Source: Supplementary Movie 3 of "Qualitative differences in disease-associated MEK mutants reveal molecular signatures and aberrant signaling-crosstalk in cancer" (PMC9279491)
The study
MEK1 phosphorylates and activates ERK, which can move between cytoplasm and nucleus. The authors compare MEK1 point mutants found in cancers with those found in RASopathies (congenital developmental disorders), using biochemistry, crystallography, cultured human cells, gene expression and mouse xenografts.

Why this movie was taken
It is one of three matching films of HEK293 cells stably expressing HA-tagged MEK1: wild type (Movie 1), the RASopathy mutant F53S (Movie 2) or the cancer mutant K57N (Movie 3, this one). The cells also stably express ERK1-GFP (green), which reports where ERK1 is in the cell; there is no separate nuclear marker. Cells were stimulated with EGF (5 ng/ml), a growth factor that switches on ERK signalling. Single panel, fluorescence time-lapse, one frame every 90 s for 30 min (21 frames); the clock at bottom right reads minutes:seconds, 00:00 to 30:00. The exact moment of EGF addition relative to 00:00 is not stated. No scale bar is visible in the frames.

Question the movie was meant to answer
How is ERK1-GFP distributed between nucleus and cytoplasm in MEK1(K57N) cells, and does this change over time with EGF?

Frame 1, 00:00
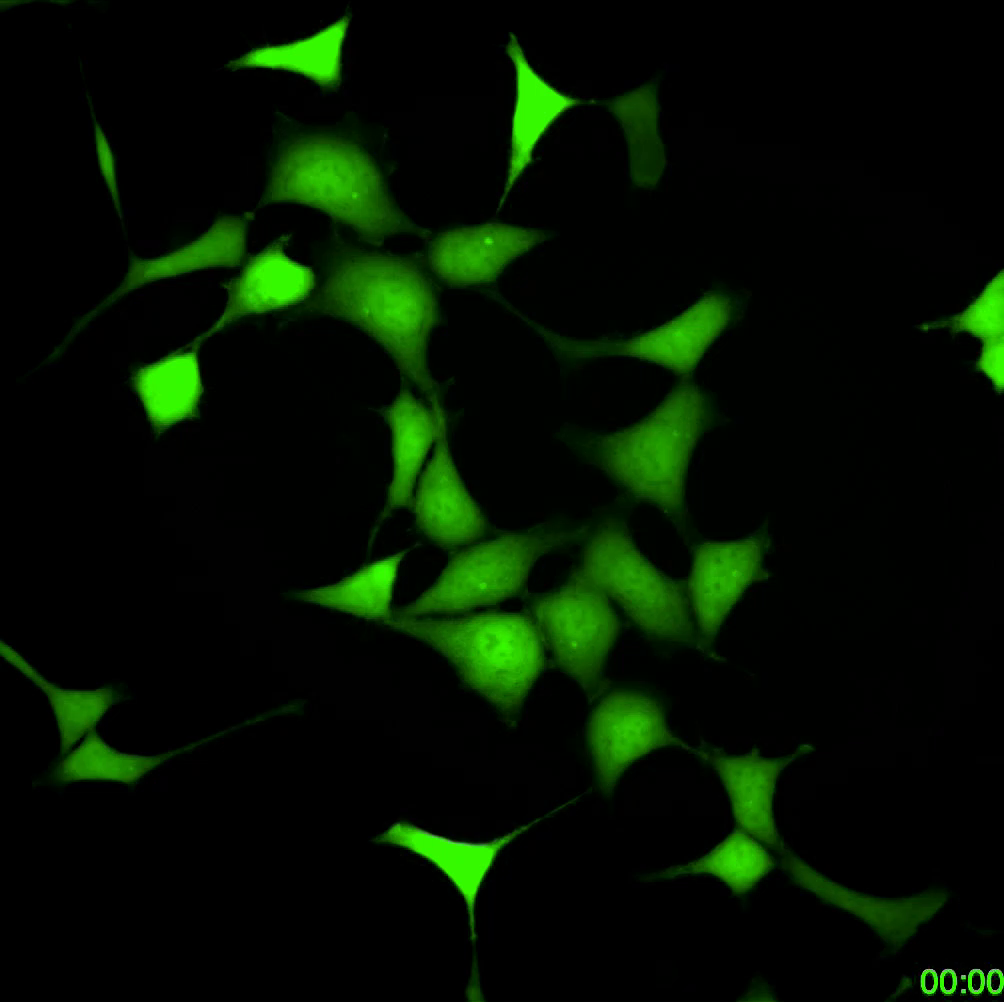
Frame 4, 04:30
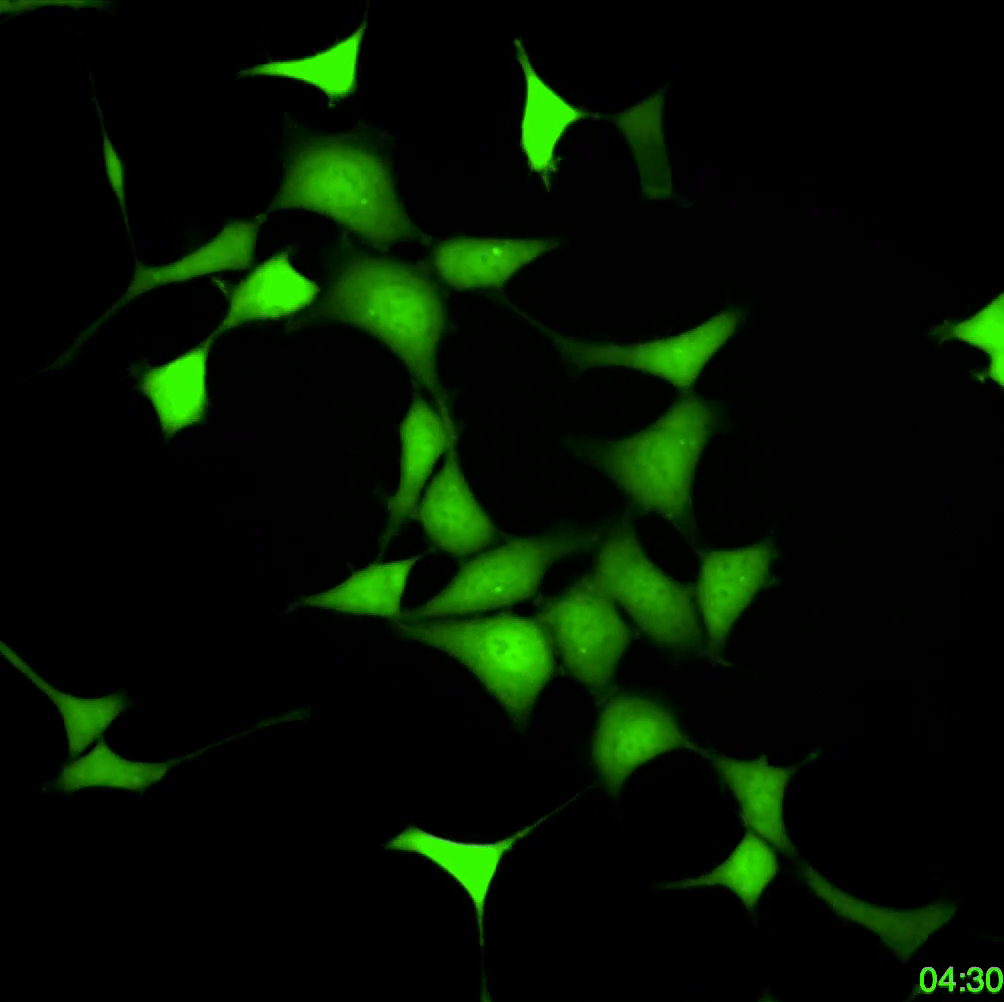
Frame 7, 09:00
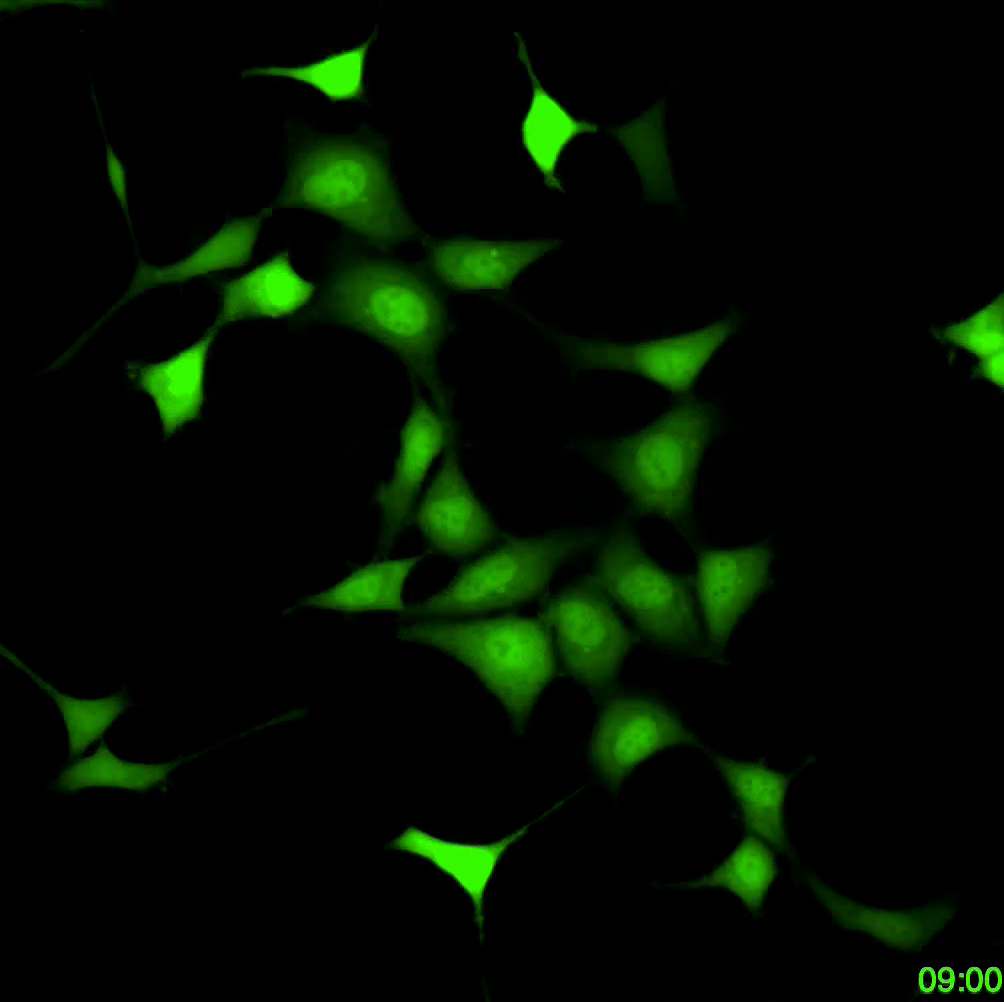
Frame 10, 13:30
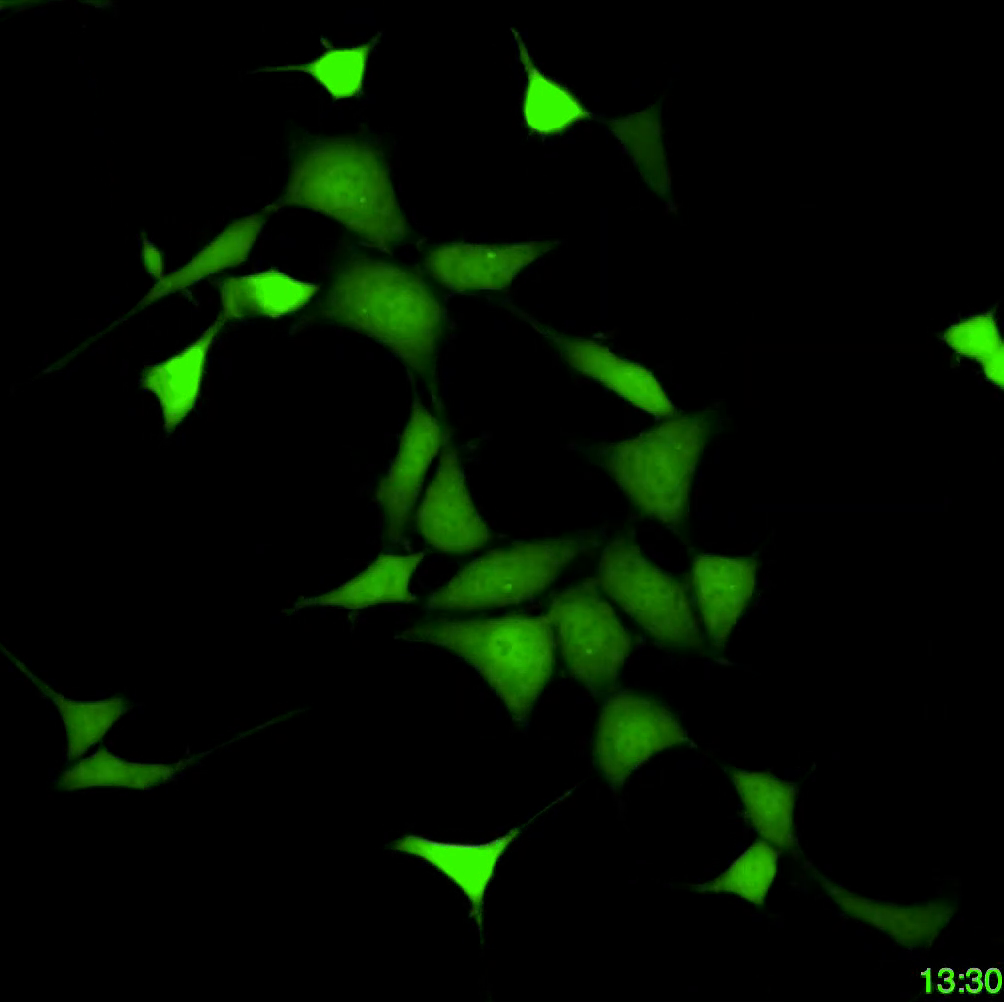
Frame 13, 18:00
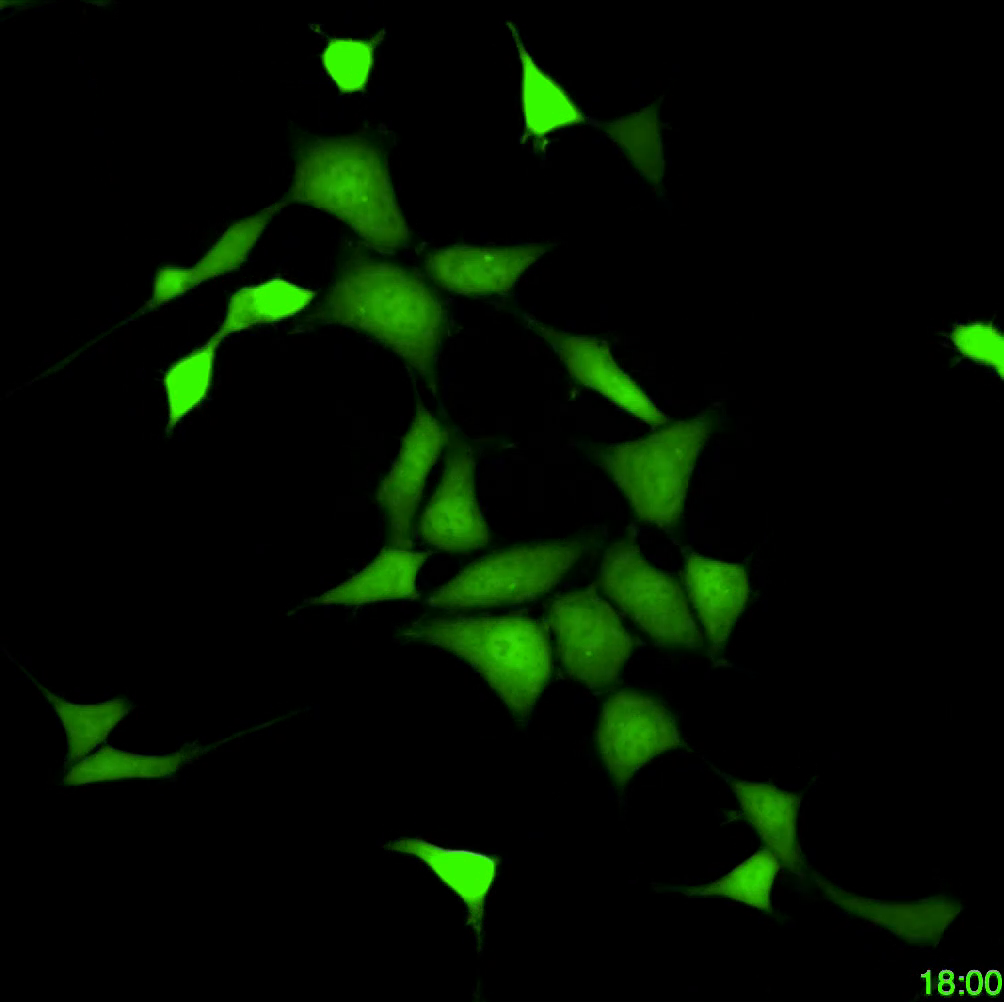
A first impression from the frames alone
Brief, nearly synchronous nuclear ERK1 pulse on top of an already nuclear pool. Frames: nuclei are barely outlined at 06:00, sharply brighter than the cytoplasm with dim nucleolus-like spots at 07:30 and 09:00, and mostly blended again at 10:30. The notes measured a ratio of about 1.3 rising to 1.6-1.7 and returning. Known: phosphorylated ERK enters nuclei after EGF, and phosphatases and feedback end the signal. Inference: K57N may leave a mobile ERK1 reserve that still answers EGF, so the mutant would raise the baseline without removing the response. Puncta and margins blur in the same frames, so a focus shift contributes and the size is uncertain.

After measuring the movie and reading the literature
Mutant-MEK1 cells still send brief ERK nuclear pulse
Cells carrying a cancer-type MEK1 mutation already hold much of their ERK1 in the nucleus, yet in this film all 15 measured cells briefly gain relative nuclear ERK1 in the EGF recording, a response the source paper itself states and plots.

MEK1 switches on ERK, and active ERK enters the nucleus. The first reader saw that in cells with the cancer mutant K57N, whose nuclei already look rich in ERK1-GFP, nuclei stand out further for about two frames and then blend again.

What was not tested comes first. There is no vehicle film, inhibitor, inert protein or z-stack, so EGF as the cause is inferred, and a small vertical shift cannot be fully excluded.

The event is there. The median ratio across the nuclear edge is flat near 1.35, jumps to 1.72 at 07:30 and is back by 12:00. All 15 measured nuclei rise above their own baseline; 14 of 15 exceed pooled noise, and 12 of 15 are within 5% of the start by 12:00. Fixed discs that ignore the drawn outlines agree. Nuclei do not brighten in raw values, though: only 1 of 15 does, marginally. Instead, cytoplasm falls in 15 of 15, within a lasting field-wide dimming. The WT film, where dark nuclei visibly fill, shows a similar form, and 4 of 4 WT nuclei peak in the same frame.

Simple defocus fails: blurring frame 6 to the later ratio would erase puncta that actually brighten. Against me, 8 of 14 puncta dim during the pulse, as a z shift would give, so the size here is uncertain.

The source reports it. Its text says EGF 'transiently augmented' nuclear localization in K57N cells, and Fig. 4d plots a bump from about 46% to 54% at 7.5 min, five experiments. One film's drift is unlikely to make that average, though a shared addition artefact is possible.

The reader's explanation is only partly supported. Raised baseline with a retained EGF response fits, and immunoblots in other cells agree (PMC6081382). The claim that phosphatases and feedback end the signal is untested. Supplementary Fig. 5d shows K57N phospho-ERK, by eye, still raised at 10 and 20 min, after the nuclear excess has gone. WT phospho-ERK also remains visible at 20 min. In fibroblasts given PDGF, transient ERK localization was uncoupled from activity and attributed to release from nuclear anchors (PMC4023404), so a different ending is plausible.

What is left as new is small: joining the brief pulse with persistent phospho-ERK in this mutant, a probable case of a known behaviour. Verdict: real, already stated and plotted in the source; low interest.

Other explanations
1) A z shift causes all of it (about 9%). For: field dims at f6, thin areas too; 8 of 14 puncta dim at f6-7, while the single F53S and two WT puncta tracked as controls show little dip. Against: constant punctum width where fitted, blur simulation fails, WT timing, five-experiment average. Blur was tested; optical sectioning cannot be tested without a z-stack. It may inflate the amplitude.
2) Brightness or display scaling (about 2%). Against: the ratio returns by f9 while brightness stays low.
3) Cell rounding or thickness (about 1%). Against: visible retraction is mostly from f8, as the pulse ends. Thickness does make the absolute baseline ratio of about 1.35 unreliable.
4) Outline bias: tested with fixed discs, rejected. 5) Lateral jump: at f3-f4, no ratio change there.

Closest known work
PMC9279491 (source, opened): same cells, same pulse, stated and plotted. Left as new: nothing for the pulse itself.
PMC6081382 (opened, passages): K57N and other active MEK mutants raise basal pERK in COS7/HeLa and EGF still raises it to the WT maximum. Same retained response; differs in being immunoblot.
PMC4023404 (opened, passages): fibroblasts given PDGF; GFP-ERK1 enters nuclei within 10 min then decays, while ERK kinase activity shows little adaptation; attributed to release from nuclear substrate anchors rather than feedback. Same transient localization and an alternative to the reader's ending mechanism; differs in cell, ligand and wild-type MEK.
PMC2585810, PMC4627772 (not opened; seen only in search results).

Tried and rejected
Whole-field intensity and sharpness: found the f6 brightness step, could not separate focus from import. Registration. Absolute nuclear brightening: rejected, 1 of 15. Pure blur: rejected. Outline bias: rejected. Puncta release as biology: 8 of 14 dip but 4 of 14 hold or rise and 2 fall less than 20%; a small z shift is simpler. My earlier wording that all 15 rises lie well outside noise was too strong: 14 of 15. Wider-ring medians after f11 were undefined because of cell D and were not used. Nine of 13 WT/F53S exclusions aside, only 4 of 9 WT and 9 of 13 F53S seeded nuclei passed the shape filter.

